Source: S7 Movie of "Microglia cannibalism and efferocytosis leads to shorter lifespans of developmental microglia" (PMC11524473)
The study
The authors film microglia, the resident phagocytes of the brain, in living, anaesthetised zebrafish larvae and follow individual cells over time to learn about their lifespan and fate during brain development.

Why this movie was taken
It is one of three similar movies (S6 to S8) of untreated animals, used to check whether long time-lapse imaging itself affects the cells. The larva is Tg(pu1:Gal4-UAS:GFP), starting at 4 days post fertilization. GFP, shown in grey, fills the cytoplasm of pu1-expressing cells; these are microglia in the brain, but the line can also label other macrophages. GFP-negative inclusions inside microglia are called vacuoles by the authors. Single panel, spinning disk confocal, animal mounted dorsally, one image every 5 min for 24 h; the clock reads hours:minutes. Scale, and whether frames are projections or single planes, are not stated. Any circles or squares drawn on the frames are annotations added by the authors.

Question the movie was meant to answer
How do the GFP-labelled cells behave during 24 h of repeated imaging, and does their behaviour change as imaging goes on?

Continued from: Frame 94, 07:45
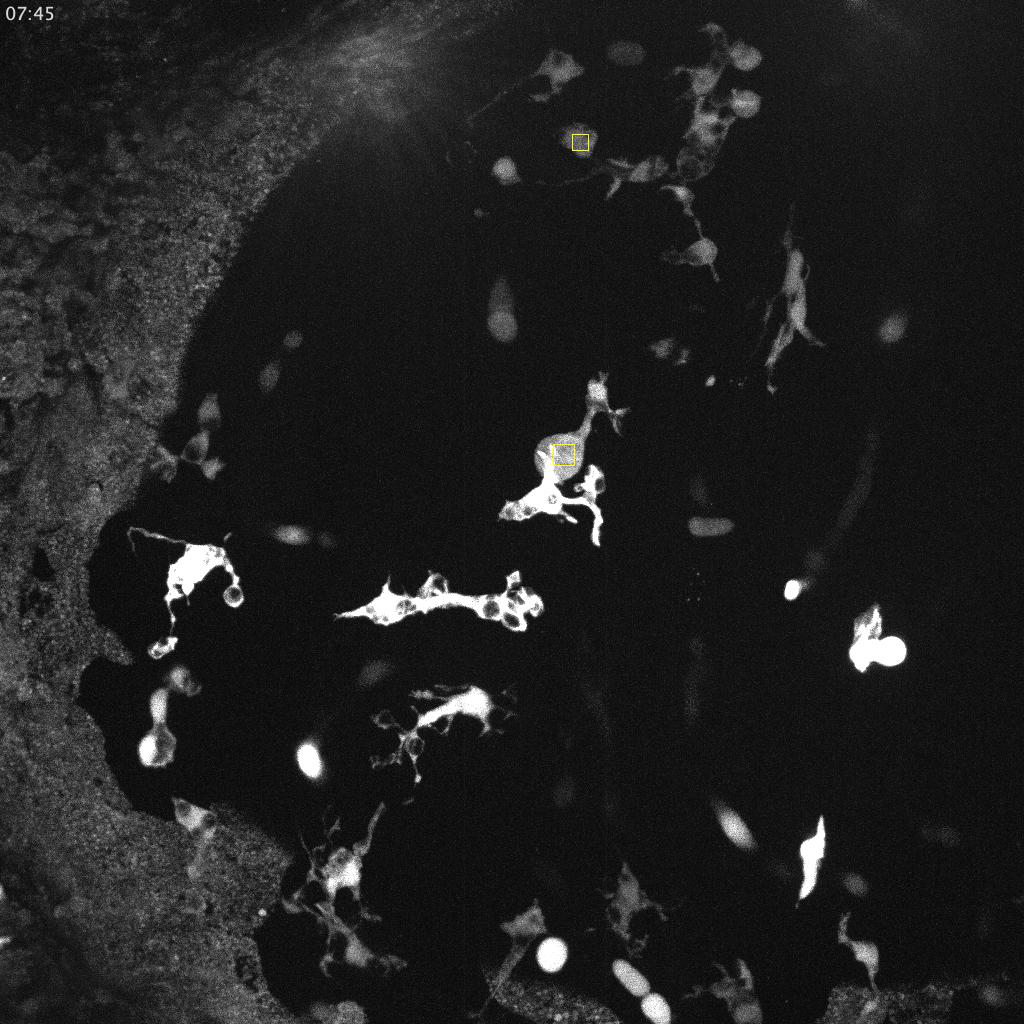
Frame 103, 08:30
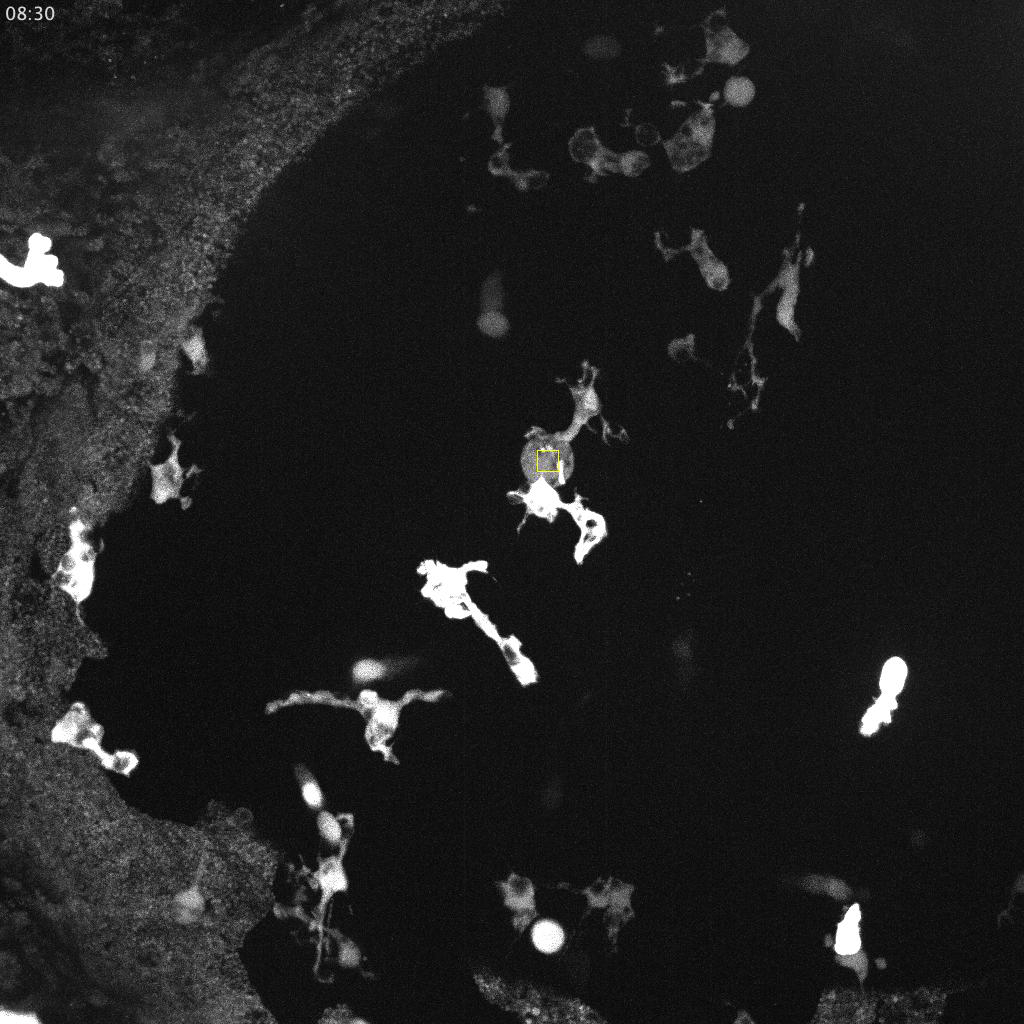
The ball-shaped central cell stays smooth and round through all 45 minutes, unlike the brief, reversible rounding seen elsewhere, which agrees with the authors' death mark. The two-swelling microglia keeps its arms pressed against and over it without visible uptake. The branched cell on the stalk keeps remodelling and stays attached, so it is probably a second, living microglia.

Farther out, two other round bodies are taken up. The one marked dead stays smooth until 08:10, gains a bright crescent where a microglia's process touches it at 08:15, and is ringed by 08:20; by 08:30 it is a dark-centred lobe on that cell. A slender microglia reaches the neighbouring round body at about 08:00, and from 08:05 that body too is rimmed and dark-centred. A closing phagocytic cup fits both, so clearance follows contact within minutes.

Other microglia stay vigorous. The inclusion-crowded cell reaches toward the central group at 08:00, withdraws by 08:10, then extends an arm away from the border with a vacuole near its tip. The bar-shaped cell gathers its bulb-tipped arms by 08:15 and regrows two long opposed arms by 08:30. The upper edge cell crawls back to the border. A very bright sphere near the lower brain edge also stays round; its identity is unknown.

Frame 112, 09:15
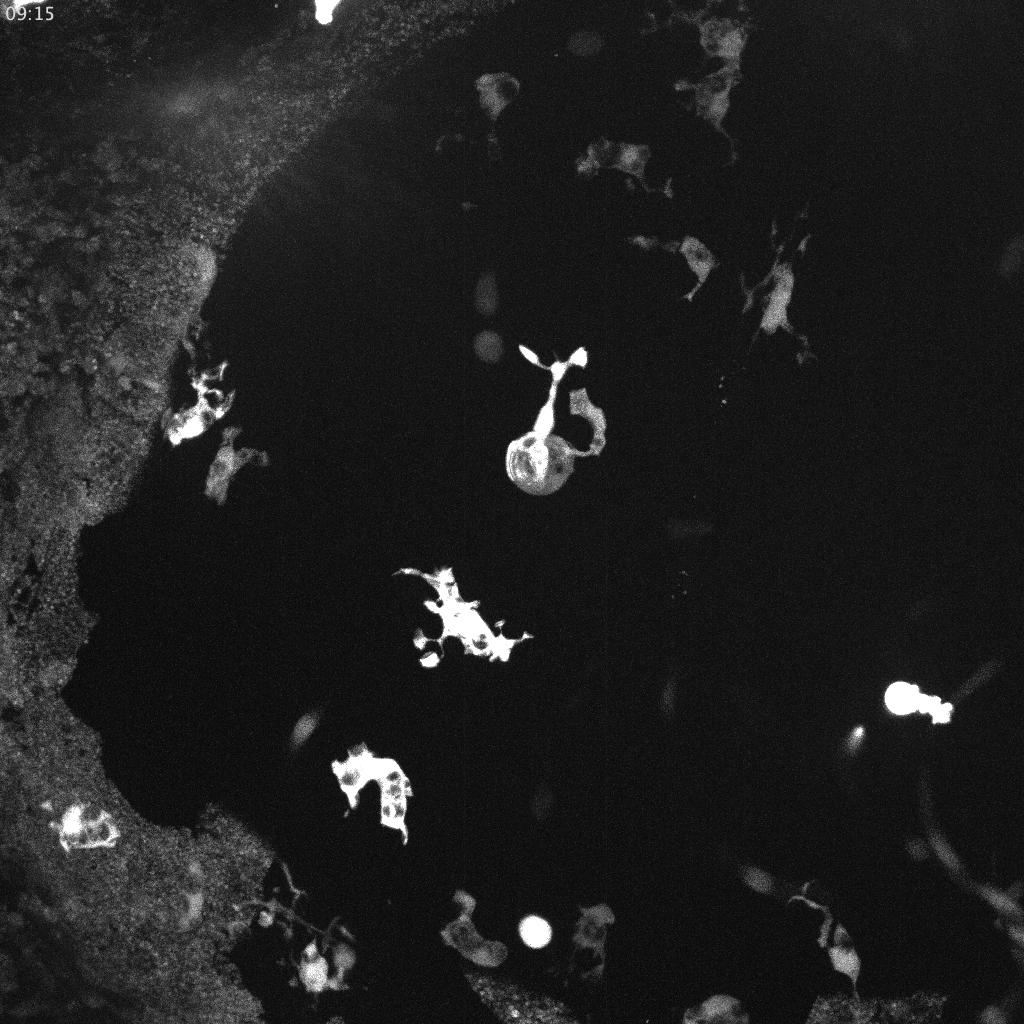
The central microglia goes from touching the ball-shaped cell to wrapping part of it, as expected of a phagocyte starting to engulf another GFP-positive cell. It climbs over the ball from 08:40 to 08:50, shifts most of its body to the far side by 09:00, then spreads a ringed lobe over one flank by 09:15. This fits an actin-driven phagocytic cup, perhaps prompted by dying-cell signals, but overlap is possible and uptake looks incomplete. The second microglia lets its body come off the ball during this time but keeps a curled arm against it at 09:15.

The other microglia remain active. The bar-shaped cell drops its opposed arms by 08:40, becomes a two-lobed body, then bends into an arch lined with vacuoles. The inclusion-crowded cell branches and sprouts cup-tipped arms, while the upper edge cell crawls far along the border. Near the lower brain edge the very bright sphere stays round and in place.

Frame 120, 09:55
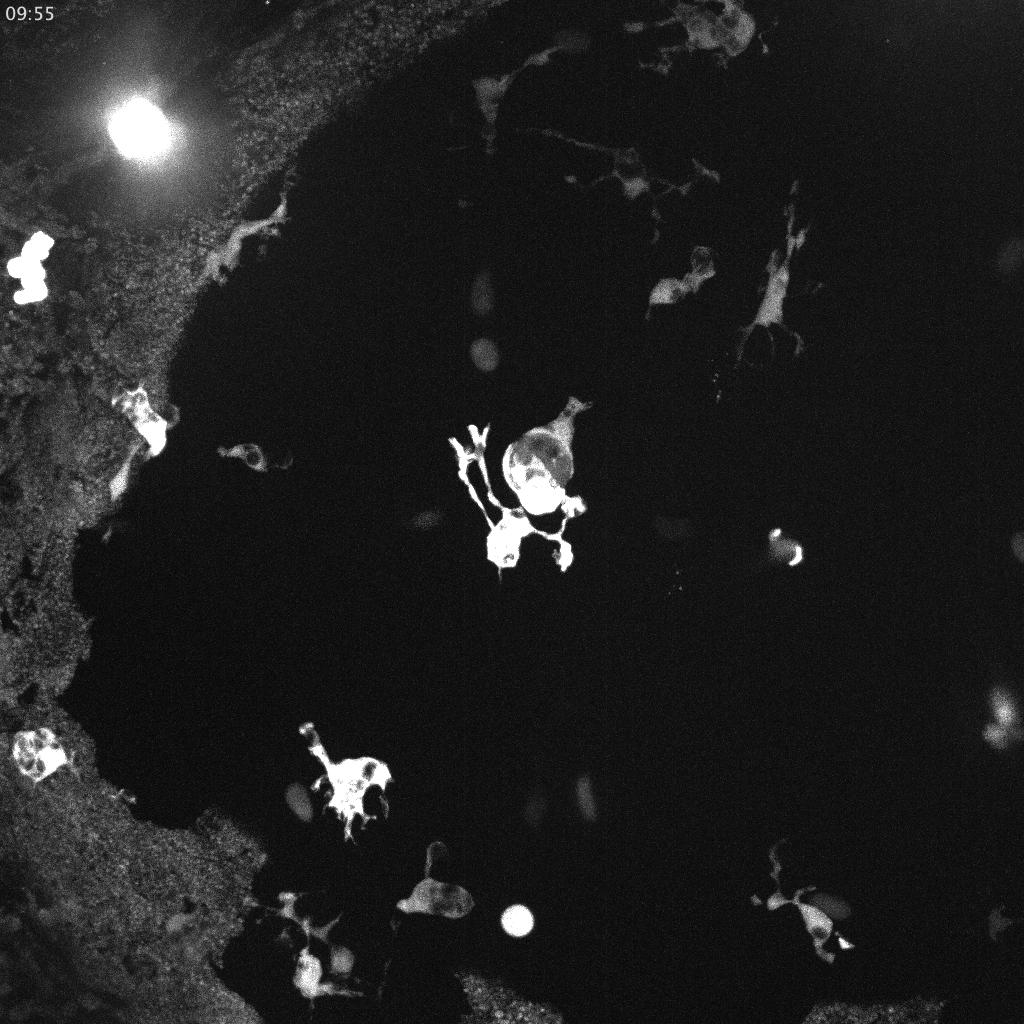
The central microglia commits its whole body to the ball-shaped cell and tries to close around it, without yet succeeding. It pulls in its long stalk at about 09:20 and spreads a GFP-rich sheet over the ball, with its mass bulging at one pole. At 09:40 the rim seems to run around most of the ball, but at 09:45 the opposite pole is bare, and at 09:50 and 09:55 one flank still lacks the bright rim. The cup therefore spreads and pulls back from frame to frame, probably because the target is as large as its eater. The uncovered ball remains large and GFP-positive, so digestion has not begun to show.

The inclusion-crowded cell shrinks its branches, points a process at the ball at 09:35, then sprouts cup-tipped arms and crawls in. By 09:50 its arms flank the ball, perhaps following dying-cell signals. The second microglia keeps a shorter attachment opposite.

The bar-shaped cell stretches from an arch into a column, then regrows branches, and the brain-edge cells keep moving along the border. Ten hours of imaging have not stopped microglial motility or attempted phagocytosis.

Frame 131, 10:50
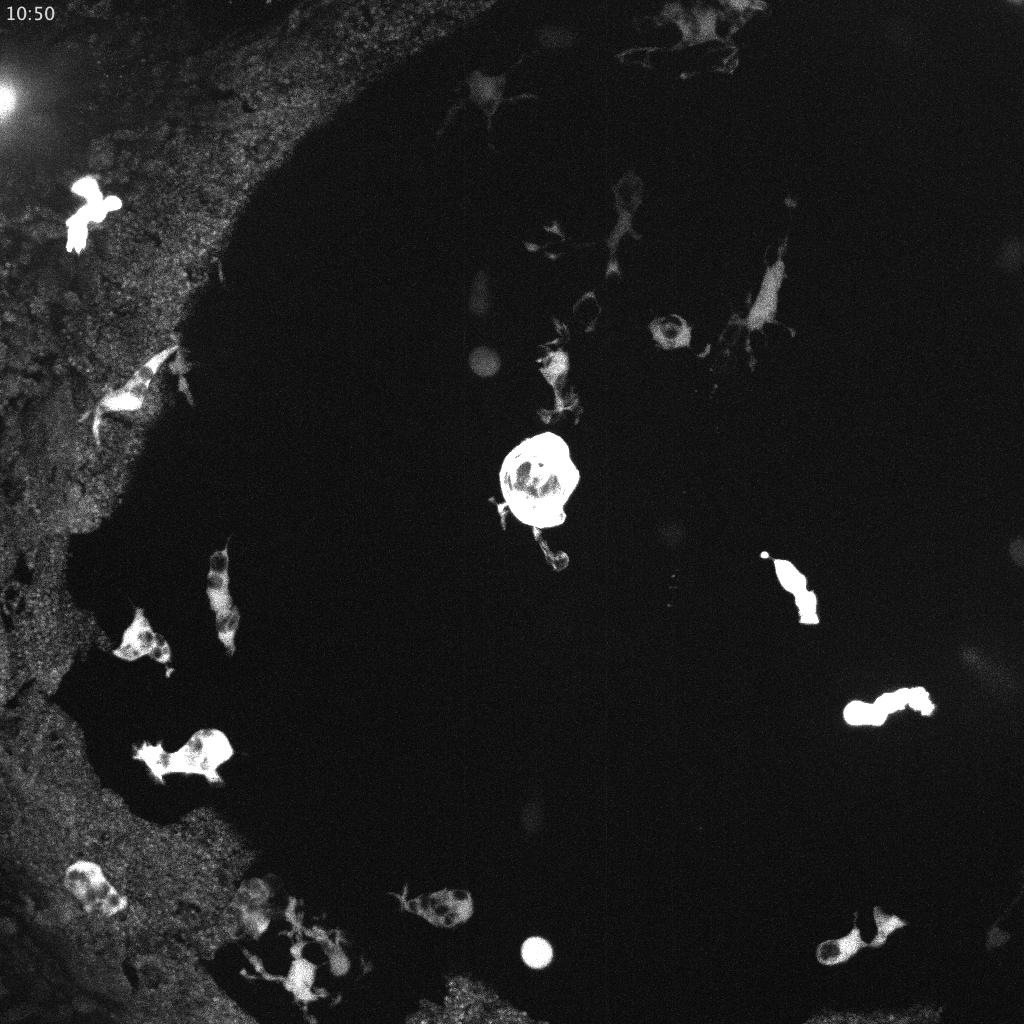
The wrapping at the centre completes and grows into a multi-cell event. At 10:10 one side of the ball still shows as a bare, dim face; by 10:20 to 10:30 a thick GFP-rich shell surrounds it. The inclusion-crowded microglia presses its arms around the ball by 10:05, merges with the shell between 10:15 and 10:30, and by 10:40 can no longer be told from the first microglia. They may be sharing or competing for the same target, and the second cell's arrival coincides with closure; close overlap, fusion, or one cell taking up another cannot be separated here. The mottled interior remains GFP-positive, so digestion is still unproven. The dimmer second microglia on the opposite side lets go, standing clear by 10:50 with its own branches and cup-tipped arms.

Elsewhere, the bar-shaped cell branches widely until 10:20, then polarises, gathers its cytoplasm and crawls toward the brain edge behind a ruffled front. Along the border, vacuole-bearing cells also stretch and move. Very bright cells with ruffled fronts and bulbous rears migrate nearby, probably neutrophils or macrophages. The isolated bright sphere stays round, while motility elsewhere shows no decline.

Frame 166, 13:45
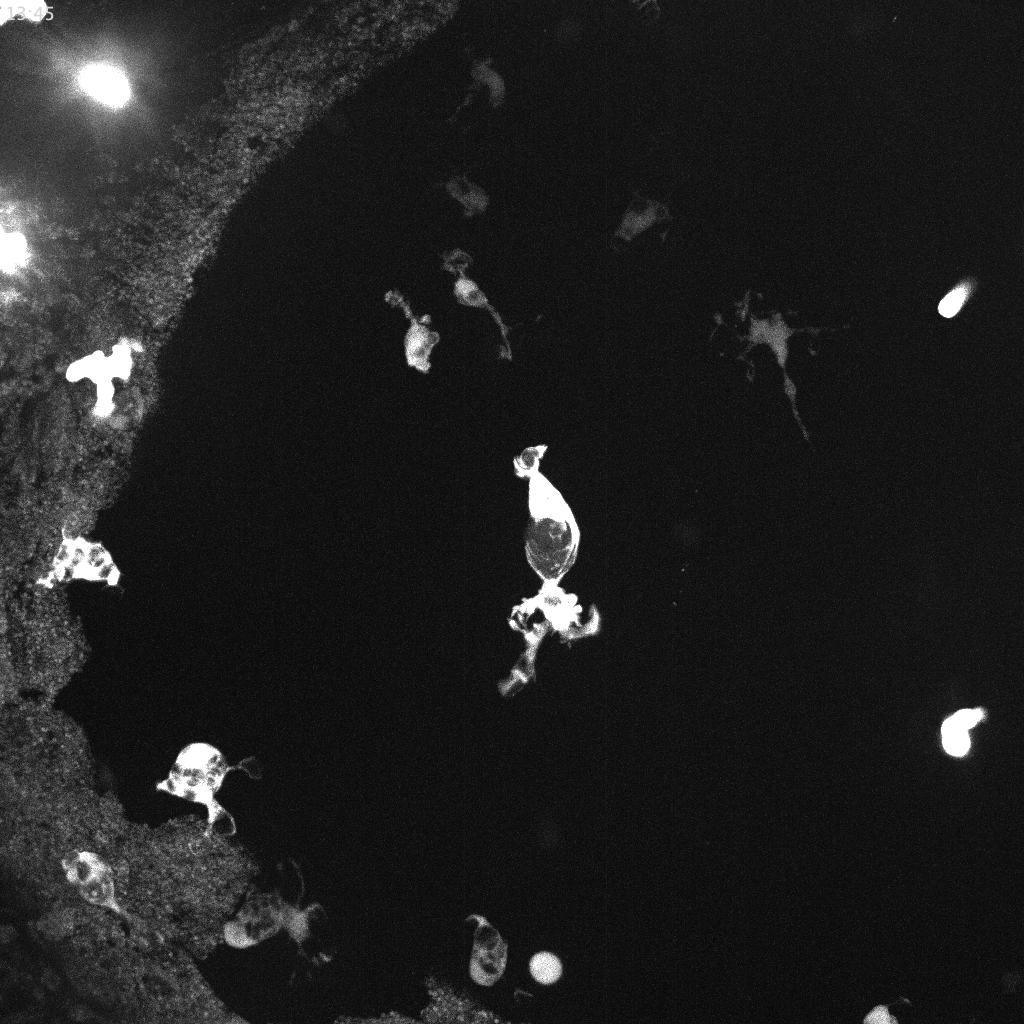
The central phagocytic complex moves from enclosing its target to remodelling, and probably digesting it. The thick shell becomes pointed by 11:20 and sends out cup-tipped arms by 12:20, exposing a large internal compartment dimmer than the surrounding cytoplasm. By 13:45 this compartment sits inside a spindle-shaped microglia behind a thin GFP rim. Its lower signal may simply be the dimmer ball, or GFP lost as a phagosome matures. A branched mass now joins the spindle only at a narrow waist, suggesting that two overlapping microglia are separating, so lasting fusion looks less likely.

Near them, a dim, immobile round body ends abruptly. It is a sharp sphere at 13:25; at 13:30 it is a faint, wider haze in the same place, and by 13:40 almost nothing remains, while the branched microglia beside it stays sharp. This fits a membrane rupturing and spilling GFP better than uptake, although a local drop out of focus is possible. A dimmer body next to it had vanished between 13:05 and 13:10.

Near the brain edge, a bright cell, probably the former bar-shaped one, rounds up, displays many vacuoles and keeps ringed arms, so rounding there accompanies active cargo handling. The isolated sphere stays round but dims slightly. Microglial motility continues after nearly 14 hours.

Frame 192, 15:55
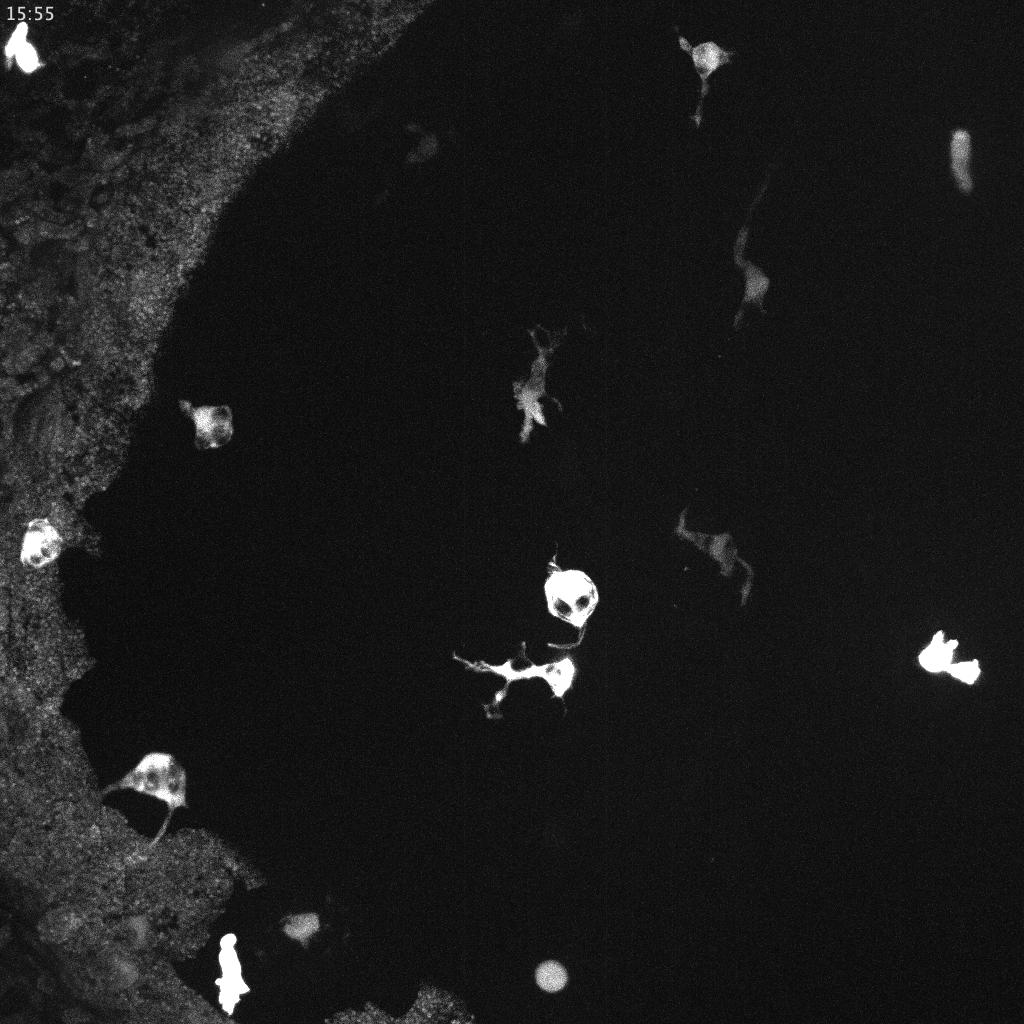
The central phagocytes resolve into two independent microglia, and the cargo-bearing one appears to process its meal. By 14:05 the waist has parted, so their earlier union was close overlap or temporary contact, not lasting fusion. The upper cell rounds up around its large, dim compartment. At 14:50 it is a smooth ball with many small dark inclusions; by 15:10 its outline is irregular, and at 15:35 a strand-crossed compartment shows in a pointed body. By 15:55 it is round again, with two compact dark vacuoles and thin processes. This fits a phagosome shrinking or splitting as lysosomes digest its cargo, though rotation or focus could account for some changes. Rounding here was again reversible, not proof of death.

Its partner keeps its vacuoles and stretches out long arms. The bar-shaped cell loses its ringed arms and ends with fewer vacuoles and two thin processes. Two dimmer microglia above meet by 14:05 and later show as one branched outline; overlap, uptake or focus loss remains possible. Activity continues at 16 hours.

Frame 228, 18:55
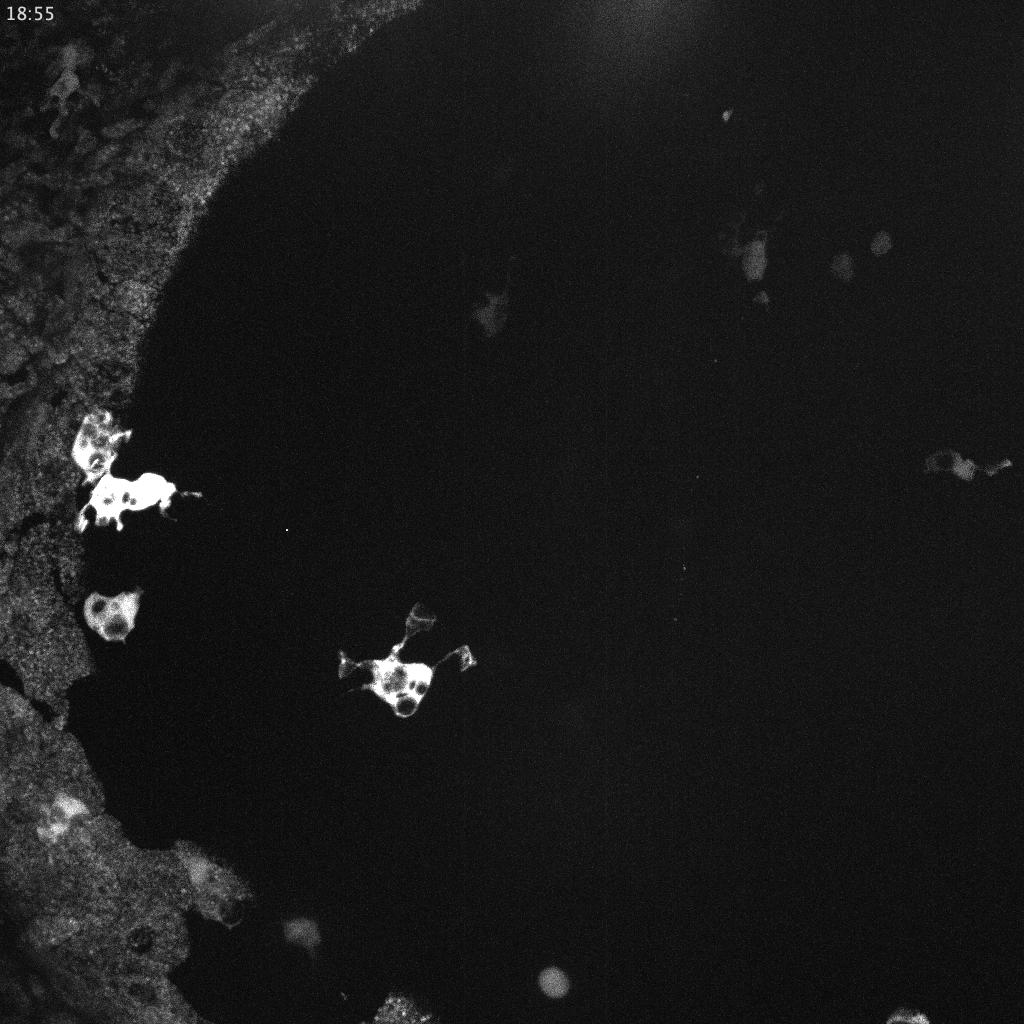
The cargo-bearing central microglia returns from rounded digestion to active sampling, so its rounding was not a death stage. It regrows branches by 16:25, though it is a ball on a long arm again at 16:55. From about 17:45 it holds ring-ended arms and crawls toward the brain edge, and by 18:55 it carries several vacuoles and three cup-tipped arms. It is probably taking up new cargo while older phagosomes persist.

Its partner contracts to a small blurred star by 16:05 and leaves only a faint haze by 16:25, clear of the cargo-bearing cell, so uptake by that cell is unlikely; sinking out of the plane is likeliest, with breakup not excluded. A branched microglia stands clear some distance away by 16:55. It may be the partner or another cell, since the haze was still in the old place at 16:50. It then moves to the border, where it touches a vacuole-rich cell by 18:55. Contact does not show engulfment.

The upper edge cell crawls along the border, keeping its vacuoles. The former bar-shaped cell loses its thin processes and dims within the edge tissue, perhaps by moving deeper. Very bright, smooth cells pass through, one beside the cargo-bearing cell at 17:25, like transient leukocytes. The isolated sphere stays round but keeps dimming, by about 40 percent over these three hours. At 19 hours, in-focus microglia remain motile.

